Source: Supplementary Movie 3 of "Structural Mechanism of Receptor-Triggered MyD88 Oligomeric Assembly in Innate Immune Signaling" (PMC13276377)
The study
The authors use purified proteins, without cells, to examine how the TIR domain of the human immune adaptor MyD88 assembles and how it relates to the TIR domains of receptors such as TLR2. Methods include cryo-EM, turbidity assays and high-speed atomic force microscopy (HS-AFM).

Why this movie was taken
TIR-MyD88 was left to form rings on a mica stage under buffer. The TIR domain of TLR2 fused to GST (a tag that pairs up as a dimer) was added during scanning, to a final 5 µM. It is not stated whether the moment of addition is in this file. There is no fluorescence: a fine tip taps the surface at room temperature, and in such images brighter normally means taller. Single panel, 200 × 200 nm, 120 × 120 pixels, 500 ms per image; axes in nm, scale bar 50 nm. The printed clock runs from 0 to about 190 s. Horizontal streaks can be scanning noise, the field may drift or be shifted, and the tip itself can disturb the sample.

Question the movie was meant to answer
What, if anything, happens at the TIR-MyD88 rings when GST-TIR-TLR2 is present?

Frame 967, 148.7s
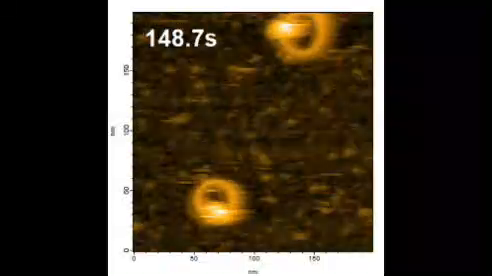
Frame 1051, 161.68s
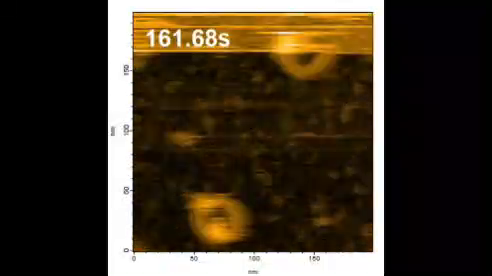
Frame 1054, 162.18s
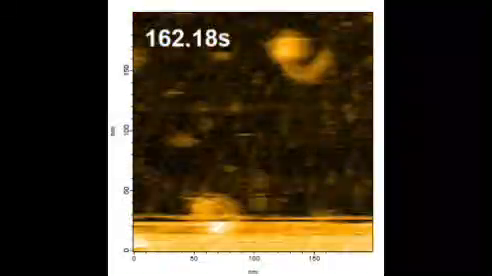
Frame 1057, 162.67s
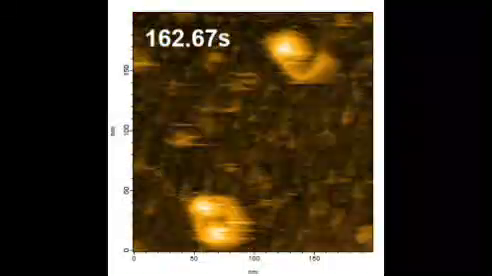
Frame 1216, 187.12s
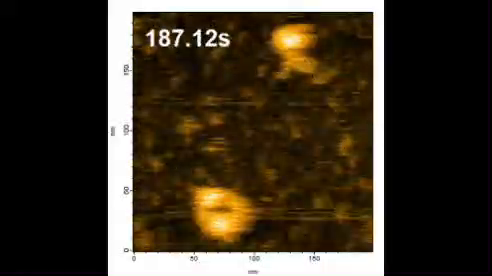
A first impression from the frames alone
The ring opens beside its bound mass, then recedes from the uncapped end while the mass-capped end survives. Seen: ring 1 is closed at 151.7 s with a mass on one arc. By 157.2 s the gap runs from beside the mass to the tip of the opposite arm. Later losses shorten that far arm (U, then hook, then short arc), while the wall joined to the mass persists to 189.6 s. Known: TIR assemblies use asymmetric contacts, so their two ends can be unequal. Inference: a bound GST-TIR-TLR2 dimer or clump could weaken or compete at one neighbouring interface, then cap or hold the end it sits on, so it would break on one side and protect on the other. Against this: one ring only, tip force, and a mass that could simply pin the wall to mica.

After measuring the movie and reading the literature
Ring breaks in steps; mass-bearing part stays
In one of two protein rings watched, a ring carrying a tall bound clump opened and lost its far arm in sudden steps while the part under the clump stayed, but a ring without any receptor protein breaks in a similar one-sided way and two of the three losses coincide with microscope disturbances.

The tests that would tie the receptor to this break (many openings, GST alone, varied force) cannot be run from these files, and the one available control argues against needing it.

MyD88's TIR domain makes double-layered rings about 30 nm across. In this movie two rings acquire tall masses, which the paper reads as GST-TIR-TLR2 on top. The first reader saw one ring open near its mass and shrink from the other end, and asked whether the receptor both breaks and protects the ring.

The event is real, in 1 of 2 rings. Unwrapping ring 1 shows a full wall at 151.9 s and a gap at 152.4 s. The far arm then jumps back at about 162 s and 172 s, its edge going from 51 to about 0 to -69 degrees. The edge on the mass side widened about 20 degrees in the first seconds and then stayed at 87-100 degrees to the end. Each loss removes about 12-18 nm, four to five subunits per layer. No comparable gap appears earlier in ring 1 or at any time in ring 2.

The gap does not start at the mass: a short stub of ordinary-height wall separates them. A random gap would lie this close about half the time, or a quarter if it may not overlap the mass. Only 1 of 4 long-lived masses was followed by opening. So nothing shows that the mass chose the breaking point.

Timing partly points to the instrument. The opening falls on a shift of the scan field, and the second loss on the two most disturbed images of the movie. The third loss has no visible disturbance, the opening image was not unusually noisy, and earlier field shifts did no damage. A tip cause is therefore likely but untested.

In Supplementary Movie 1, without TLR2, a bare ring opens, loses both layers and retreats in several steps from one edge between about 890 and 1050 s while the other edge hardly moves; later that edge shortens too. The paper says rings often disintegrate, partly from scanning force, and Supplementary Fig. 1 shows partly missing rings. One-sided loss needs no receptor.

What remains is that the mass-bearing arc survived 2 of 2 later losses. Chance, unequal ends, pinning to mica or true end protection would all do. A weak hint for protection is that the held edge has the same handedness as the one that retreats in Movie 1, one ring against one ring.

Fig. 6b shows rings arranged like these while closed, and no passage read mentions the opening. I judge it a new instance of known ring disintegration.

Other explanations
1. The mass passively pins its stretch of wall to mica or shields it from the tip, so only the far arm goes (about 11%). For: in 2 of 2 later losses the far arm shortened and the mass end did not. Against: equal ends give this 1 time in 4, and Movie 1 shows a run of several losses on one edge with no mass.
2. Bound GST-TIR-TLR2 specifically stabilises the nearby end, with or without weakening a neighbouring interface (about 7%). For: the authors place the particle on the upper ring surface, where it might bridge subunits (inference); the edge that holds here has the same handedness as the one that retreats most late in Movie 1. Against: one ring against one ring; a stub separates mass from gap; only 1 of 4 long-lived masses was followed by opening; the fusion protein was not identified in the mass.
3. The gap is an AFM shadow of the tall mass (under 2%). The gap lies above and to the right of the scan tail, keeps sharp edges and widens while the mass stays.
4. Rotation or drift of ring 1 (under 1%). The mass angle is stable and total arc length falls.

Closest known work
Nearest: PMC13276377 (source, opened by passages): same rings, stepwise and partly one-sided disintegration without TLR2, and topping by GST-TIR-TLR2. Left as new: only that one topped ring in this movie lost its far arm and kept its mass-bearing arc.
PMC11394124 (opened by passages): TLR2 TIR nucleates MyD88 TIR crystals that elongate from one end; same protein pair and an end asymmetry, but growth rather than loss.
PMC5684232 (opened by passages): HS-AFM of alpha6 splitting the proteasome alpha7 double ring; binder-driven disassembly, but between stacked rings of another protein.
PMC7496922 (opened by passages): the HS-AFM tip disrupts even streptavidin-biotin binding; supports tip-driven loss.
PMC11390976 (not opened; search result): ligands that stabilise an actin filament end; end protection in another polymer.

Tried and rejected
Tests the claim needs and that could not be run from these files: gap angle against mass angle over many openings; recession at mass-bearing and bare ends of many rings; the same with GST alone or an interface-dead TIR-TLR2; variation of tip force. The only control available, Movie 1, came out against needing a mass.
Shadowing, rotation and repeated frames were considered; repeated pictures recur about every 42 file frames and look like encoder repeats. A RANSAC circle fit for Movie 1 was judged unreliable once the ring was an arc and was replaced by template tracking. Movie 1 edge values are noisy for the small early gap and single-layer stages, so only late edges are used. Naming a plus or minus end in Movie 3 was dropped: no regrowth was seen and both layers go together.

